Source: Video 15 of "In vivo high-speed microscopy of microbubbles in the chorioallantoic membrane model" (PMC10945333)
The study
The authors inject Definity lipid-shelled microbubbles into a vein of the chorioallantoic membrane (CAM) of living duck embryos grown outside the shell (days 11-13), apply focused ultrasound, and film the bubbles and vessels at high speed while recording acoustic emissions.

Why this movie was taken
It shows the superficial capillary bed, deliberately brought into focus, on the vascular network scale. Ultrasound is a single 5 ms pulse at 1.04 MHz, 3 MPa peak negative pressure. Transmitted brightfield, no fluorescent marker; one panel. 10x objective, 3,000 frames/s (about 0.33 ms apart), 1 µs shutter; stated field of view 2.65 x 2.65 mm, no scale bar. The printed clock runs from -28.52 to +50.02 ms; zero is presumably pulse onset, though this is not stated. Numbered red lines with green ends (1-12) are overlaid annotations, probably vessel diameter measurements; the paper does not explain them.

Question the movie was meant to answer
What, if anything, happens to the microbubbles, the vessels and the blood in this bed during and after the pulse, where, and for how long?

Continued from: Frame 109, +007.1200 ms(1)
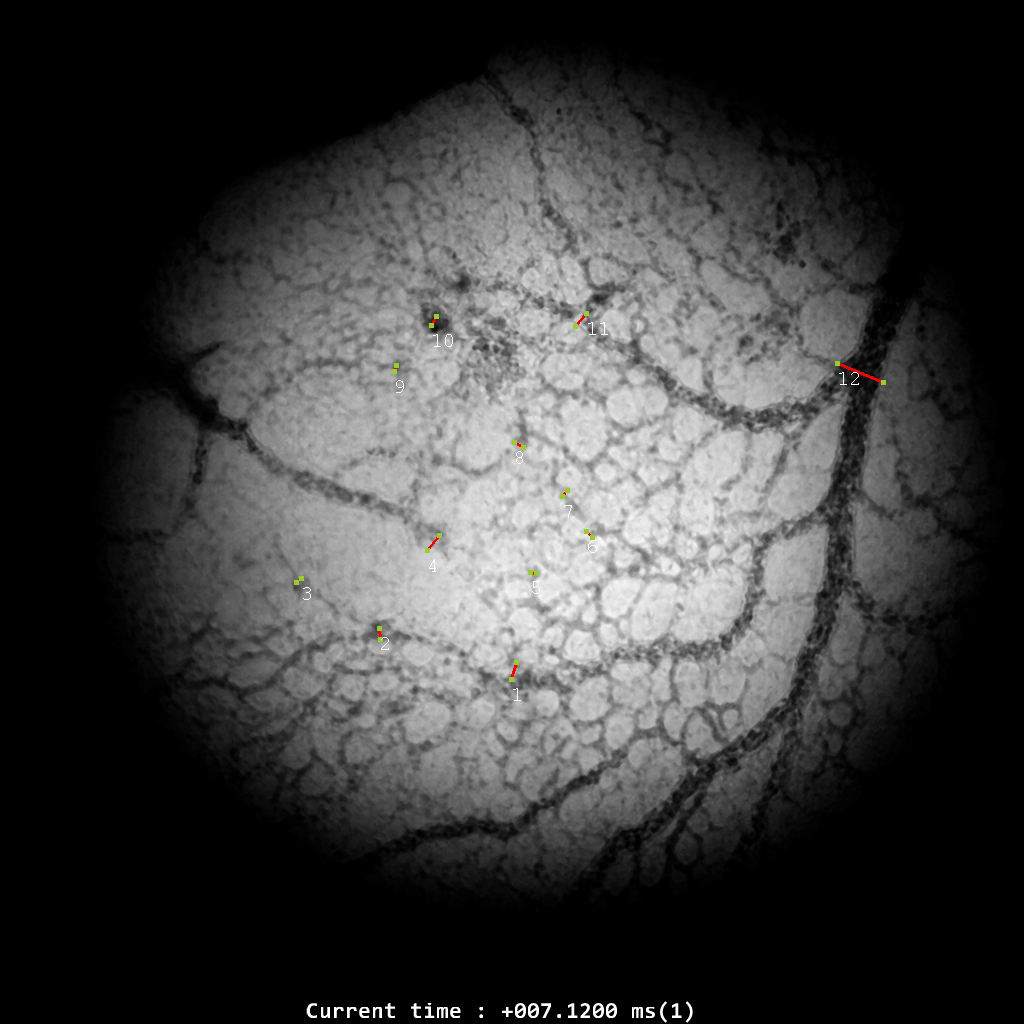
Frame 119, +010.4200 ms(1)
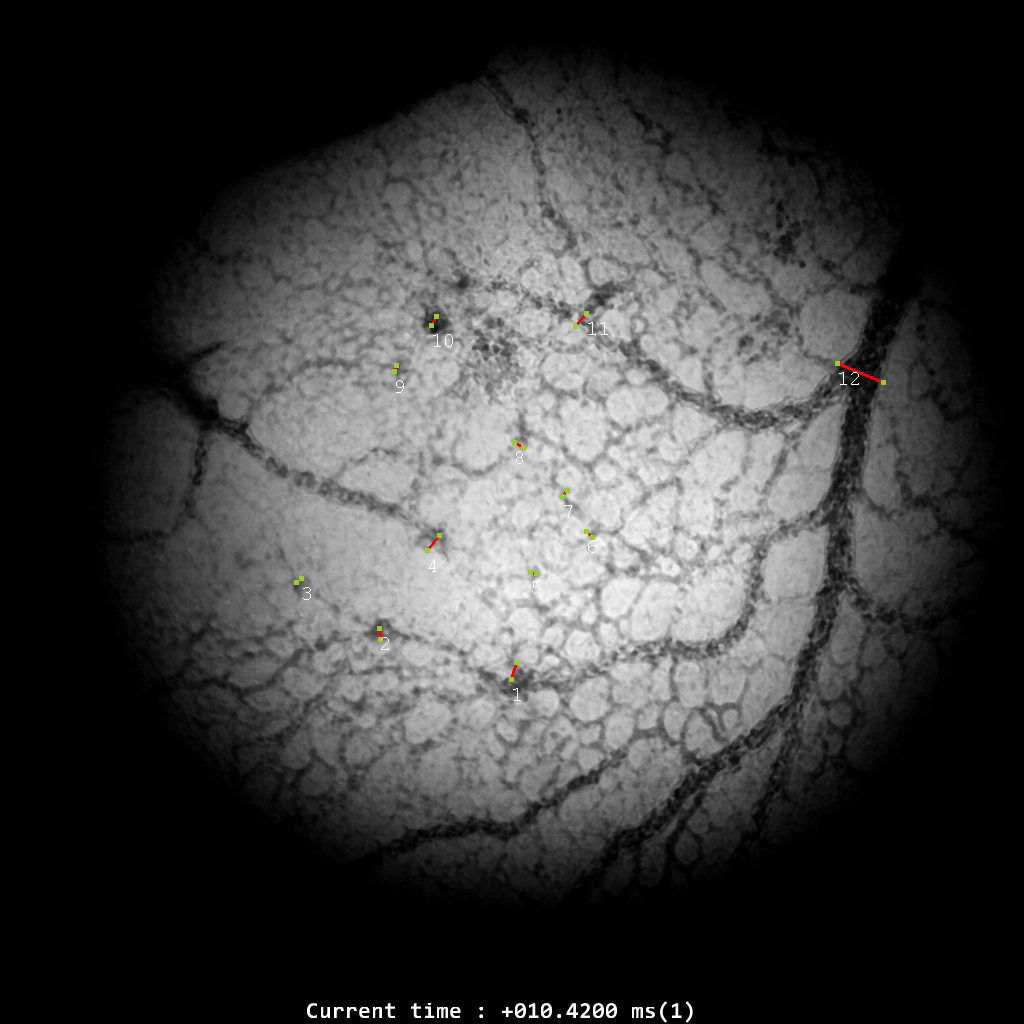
Red cells are collecting at several injured sites at once. The mass at marker 1 grows to about 0.1 mm, the fringe past marker 4 becomes a dark cap about 50 µm across, and the spot at marker 2 enlarges from about 45 to 57 µm. Each is fed by fast flow: the marker 1 venule still runs backward at about 13 mm/s, the marker 11 venule backward at about 10 mm/s, and the marker 4 arteriole forward at about 20 mm/s.

A vein and an artery emptying toward the same small region means that region is at lower pressure than both. Torn walls opening into tissue explain this well. A closed end would stop the flow once it had filled, so simple crowding against a blocked outlet fits poorly, although no tear is resolved.

The marker 10 spot keeps its outline while slowly darkening. The mass beside marker 11 is largely unchanged; some gas may remain there, since pockets tens of micrometres wide dissolve slowly. The branch beyond marker 4 stays empty. The trunk keeps its calibre, but the stretch between the two reversed venules remains almost stagnant, so the effect on flow reaches past the injured spots.

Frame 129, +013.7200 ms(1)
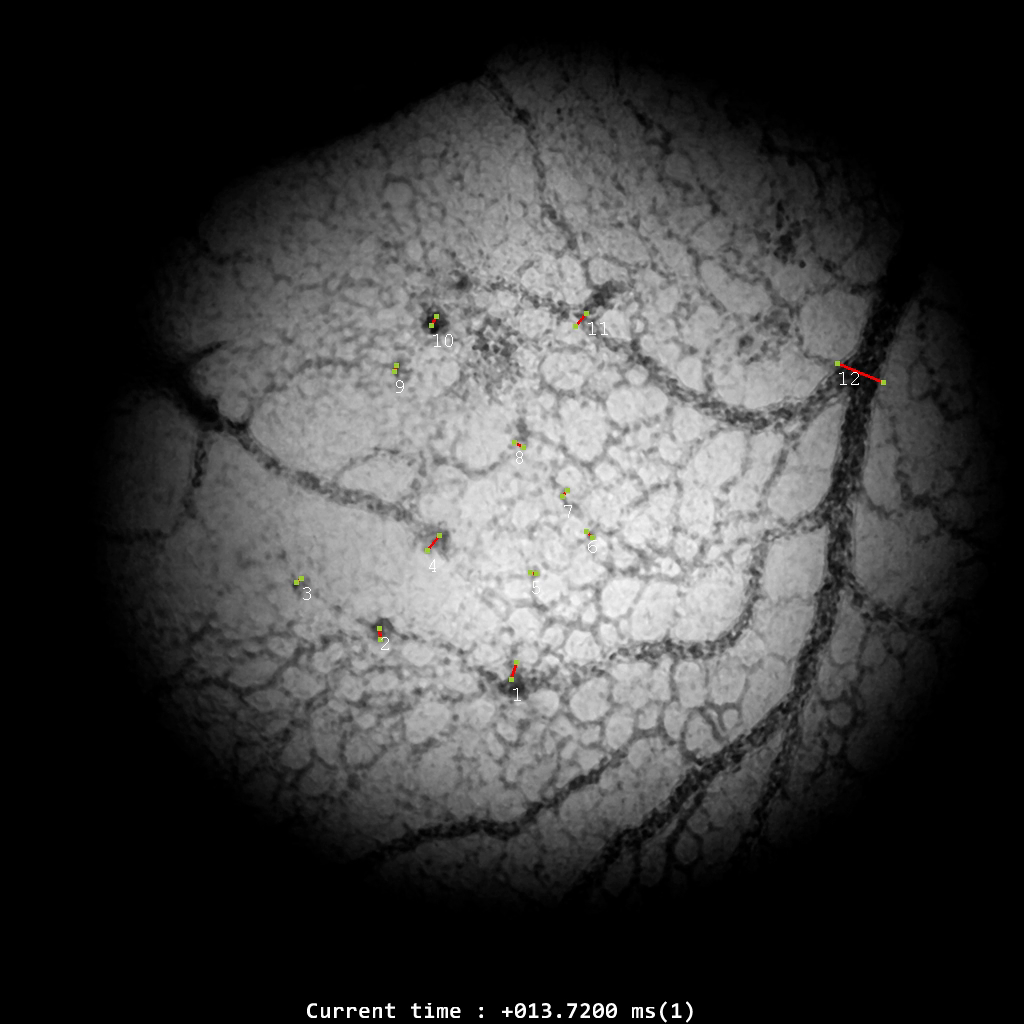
Both damaged supply lines are still emptying into the bed about 10 ms after the sound probably ended. In the marker 1 venule, red cells keep rushing backward from the trunk at about 13 mm/s. The stretch within 0.2–0.3 mm of the marker looks sparser, but cells cross it and enter the dark mass, so this is a cell-poor batch of blood and not a vessel that has stopped. Fast flow also spreads cells apart and makes columns look broken. Active muscle constriction is too slow to be involved.

The marker 1 mass darkens and is now just over 0.1 mm across. The cap at marker 4, fed at about 20 mm/s, thickens to nearly 60 µm, and the spot at marker 2 darkens. A small spot at marker 9 becomes distinct, so capillaries as well as larger vessels seem to be leaking. Growth at this many sites while the feeding flow continues favours extravasation over trapped gas.

The marker 10 spot keeps its outline, and the mass beside marker 11 is somewhat larger. Beyond marker 4 the old branch stays empty. The trunk keeps its calibre and remains nearly stagnant between the two reversed venules.

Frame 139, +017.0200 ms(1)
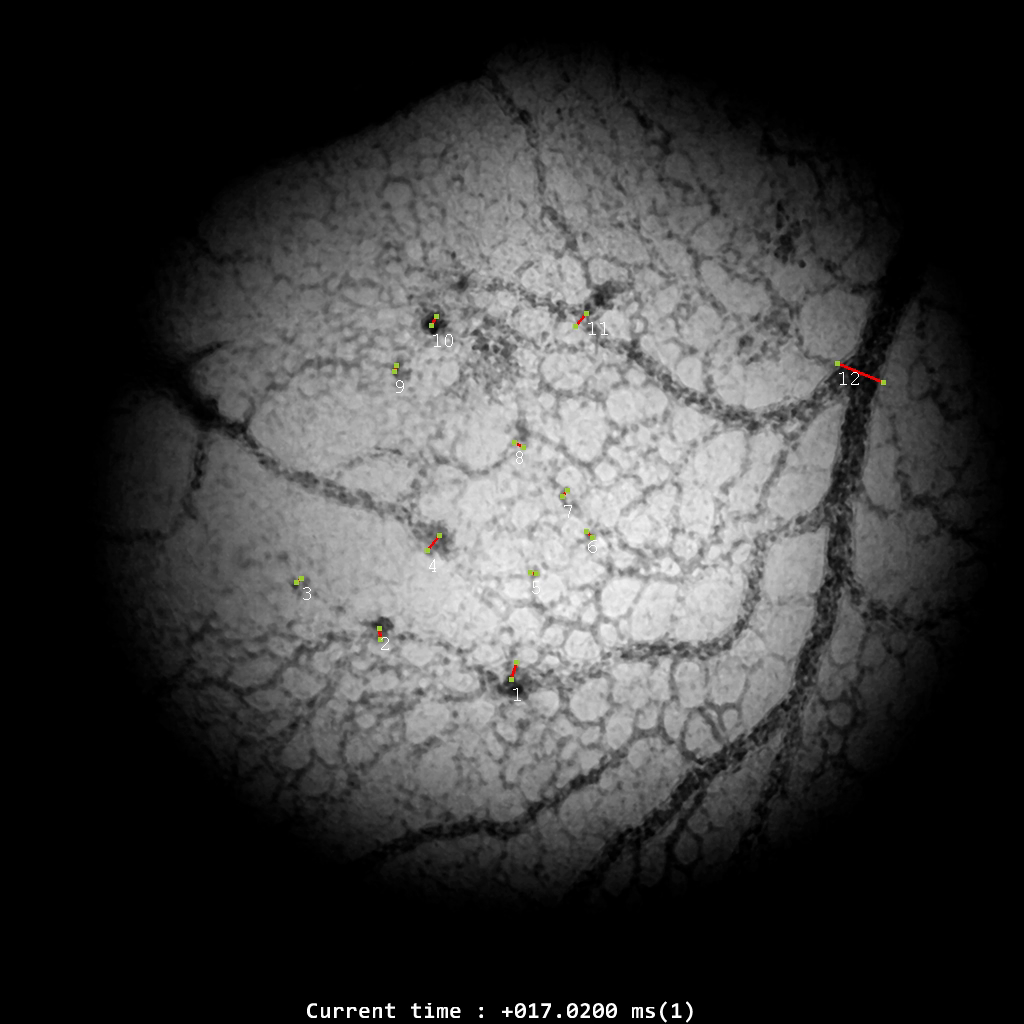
The cap at marker 4 is now growing quickly, from about 60 to nearly 80 µm across, as the arteriole keeps delivering red cells at about 20 mm/s. Arterial blood is probably escaping near the end of the vessel faster than the tissue can hold it back. The spot at marker 2 also darkens, and the marker 1 mass edges up to about 0.11 mm.

The marker 1 venule still runs backward at about 12 mm/s. A pale gap of perhaps 0.1 mm lies between the packed column and the marker, but cells continue to cross it in thin strands. The gap therefore seems to be a stretch that blood traverses quickly or with few cells, perhaps with a partly narrowed lumen, and not a place where blood has stopped. Neighbouring capillaries stay sharp, so it is not loss of focus.

The marker 11 venule, at about 9 mm/s backward, is slowing gradually, as expected if the pressure driving it is being spent. The marker 10 spot keeps its outline, and the marker 9 spot is clearer. About 13 ms after the probable end of sound, the trunk's calibre is unchanged, though its flow is still diverted.

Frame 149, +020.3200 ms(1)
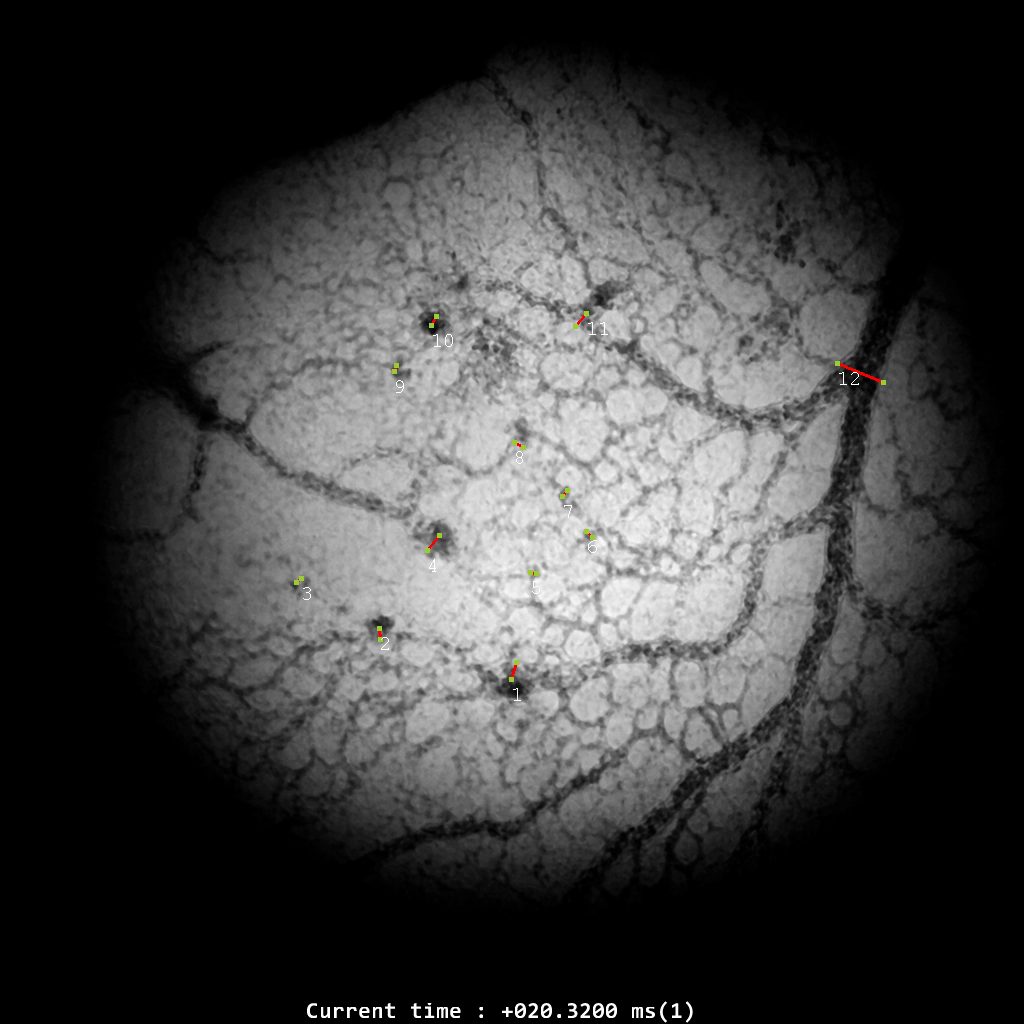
Arterial blood continues to build the mass at marker 4, which becomes denser and rounder, a little over 80 µm across, and is now clearly wider than its 35–40 µm feeder. Red cells in that feeder still travel toward it at about 19–20 mm/s, so the thin, faded column behind the mass is one of spread-out, fast-moving cells and does not mean supply has ended. A soft-edged mass that widens while its feeder keeps flowing makes leakage through a torn wall the best explanation, although no tear is visible.

The marker 1 venule belongs to the opposite tree and is running backward, at about 12 mm/s, so its mass is being filled with venous blood drawn from the trunk. That makes the injured bed the lowest-pressure point between artery and vein. The marker 1 mass darkens further at about 0.1 mm.

The spots at markers 2 and 8 also darken slightly, while the marker 10 spot keeps its outline. The branch that once continued beyond marker 4 remains empty, so capillaries downstream have probably lost their arterial supply. The trunk keeps its calibre.

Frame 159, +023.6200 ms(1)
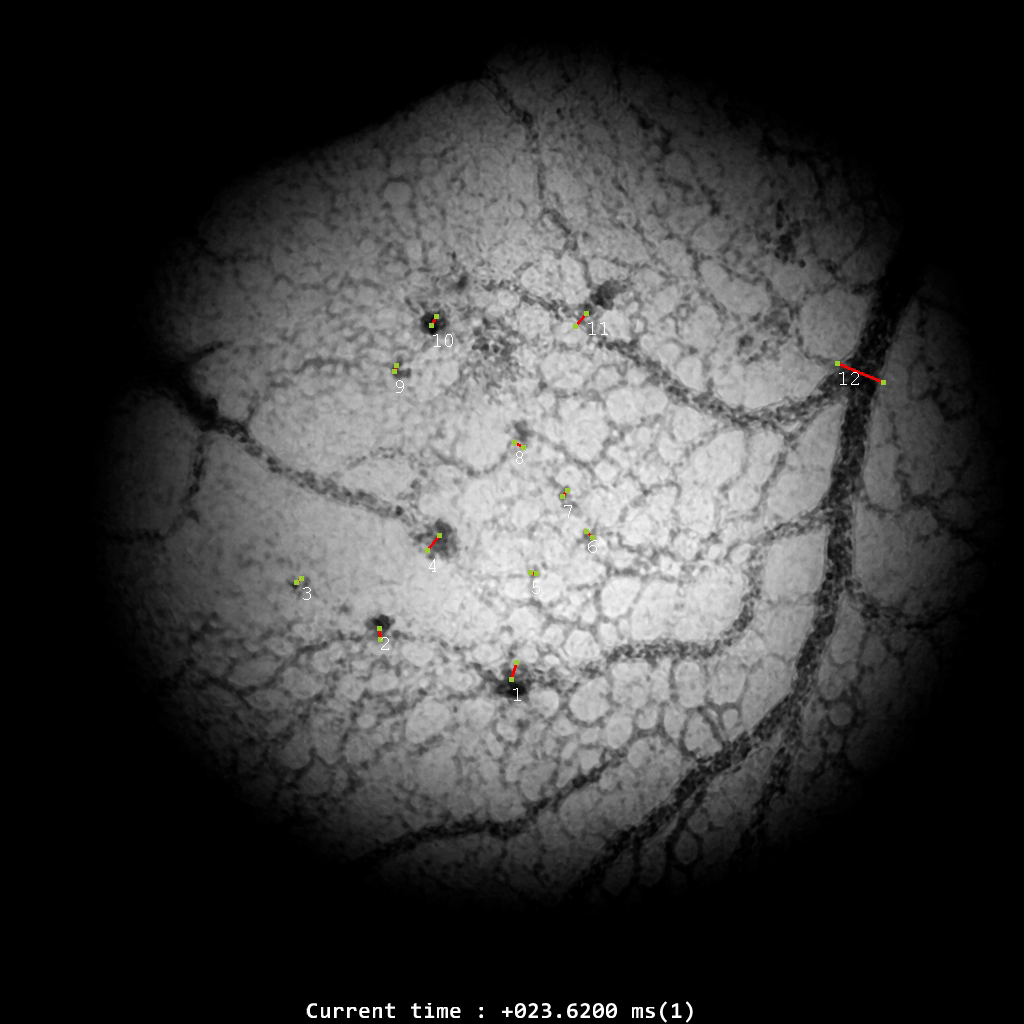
The leaks keep growing at a steady pace. The marker 4 mass widens to about 90 µm, fed by its arteriole at nearly 20 mm/s, and the marker 1 mass reaches about 0.115 mm as its venule continues to run backward at about 12 mm/s. The marker 4 column looks narrow and broken over its last stretch, but the cells in it are moving fast toward the mass, so sparse packing and speed probably explain its look better than a shift back toward the parent artery, which is not seen.

Small spots among the capillaries are part of the same process: those at markers 6, 7 and 8 have become darker or wider. Even vessels one or two cells wide were therefore probably breached. They fill more slowly than the large masses, as expected for thin, high-resistance channels.

The spots at markers 2 and 10 persist, with marker 2 darkening. The marker 11 venule still runs backward, at close to 9 mm/s. About 20 ms after the probable end of sound, the branch beyond marker 4 is still empty, and the trunk keeps its calibre while most of its usual upward flow stays diverted into the marker 1 venule.

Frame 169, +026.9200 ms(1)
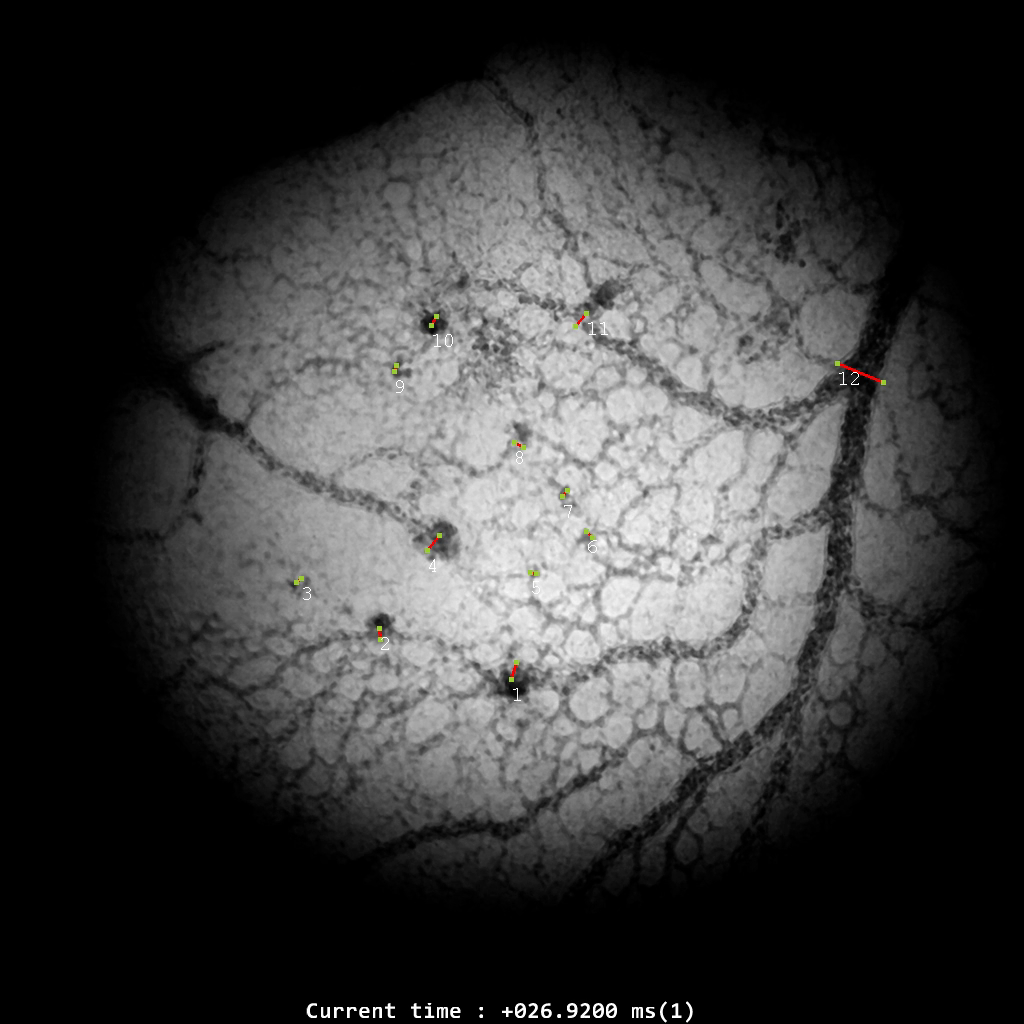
The marker 4 arteriole keeps feeding its mass, now close to 0.1 mm across. Its column looks fuller and reaches almost to the mass, while cell speed is unchanged at about 19 mm/s, so a better-packed stretch of blood is probably passing through and not a supply that had failed and restarted. Sustained flow into a growing mass is hard to reconcile with a blocked end and supports escape through a torn wall, though the tear itself is not resolved.

In the marker 1 venule, blood still runs backward at about 12 mm/s and the mass at the marker darkens. Sparse strands near the marker are cells in transit. The spot at marker 2 also enlarges, to about 70 µm.

The small spots at markers 6 and 7 are still slightly larger or darker, and the marker 10 spot keeps its outline while darkening. The marker 11 venule has slowed to about 8 mm/s backward, and between the two venules' junctions the trunk is almost still or creeping the wrong way. The branch beyond marker 4 stays empty, so the arteriole's blood is still not reaching its former capillaries. The trunk keeps its calibre.

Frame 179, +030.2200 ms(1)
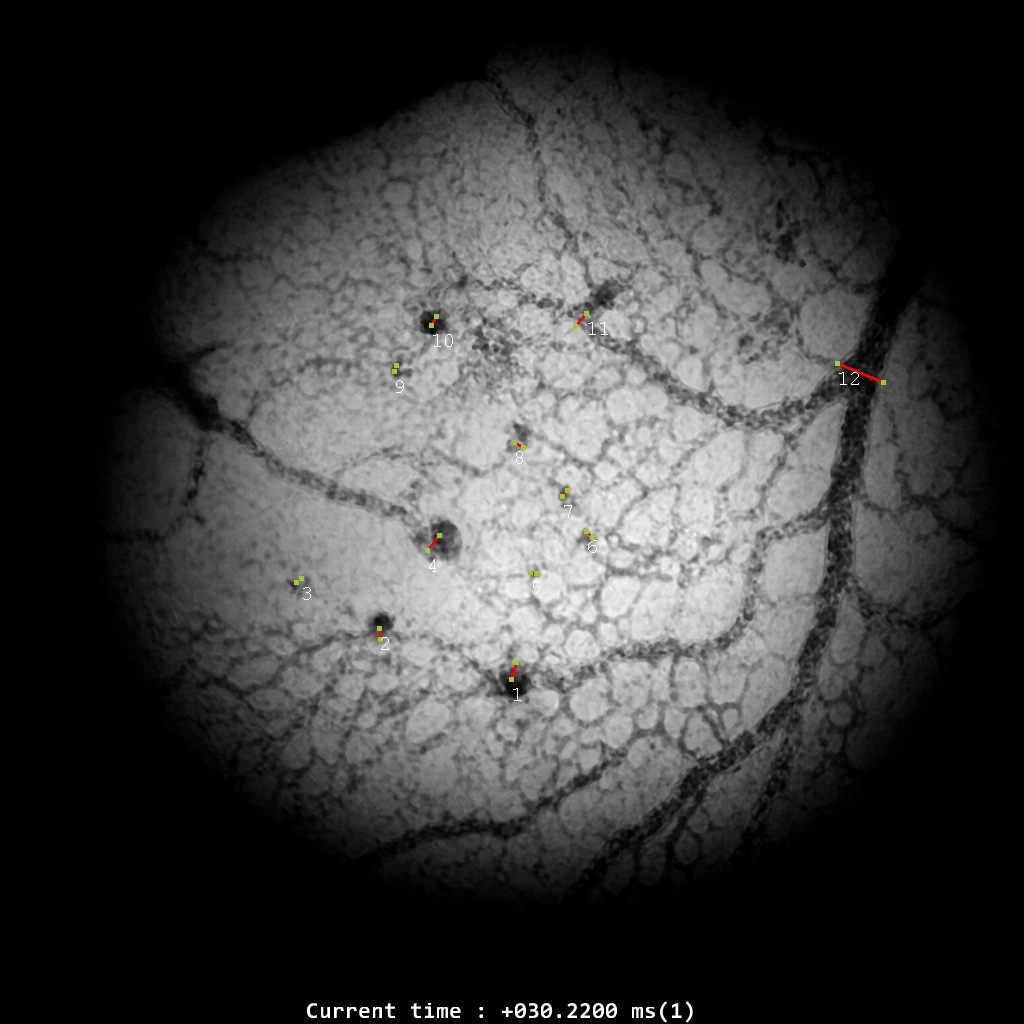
Blood is still escaping toward both large injuries. The marker 4 mass becomes rounder and slightly larger, just over 0.1 mm across and well wider than its feeder, in which cells keep arriving at about 19 mm/s. The pale, narrow stretch just behind it is crossed by fast, widely spaced cells. Growth has slowed compared with the first 20 ms, which fits leaked blood spreading into a larger area and pressing against tissue.

The marker 1 venule runs backward at about 12–13 mm/s, its column patchy, with a thin strand bridging most of the gap to the marker. The mass there keeps its size over this interval while remaining the darkest in the bed. Cells may be spreading in depth or packing together, which would not show as a wider outline.

The capillary spot at marker 7 grows to nearly 30 µm, and the marker 10 spot begins to darken more clearly, which fits added red cells better than dissolving gas. The marker 11 venule is still reversed at about 8 mm/s. The branch beyond marker 4 stays empty, and the trunk keeps its calibre.

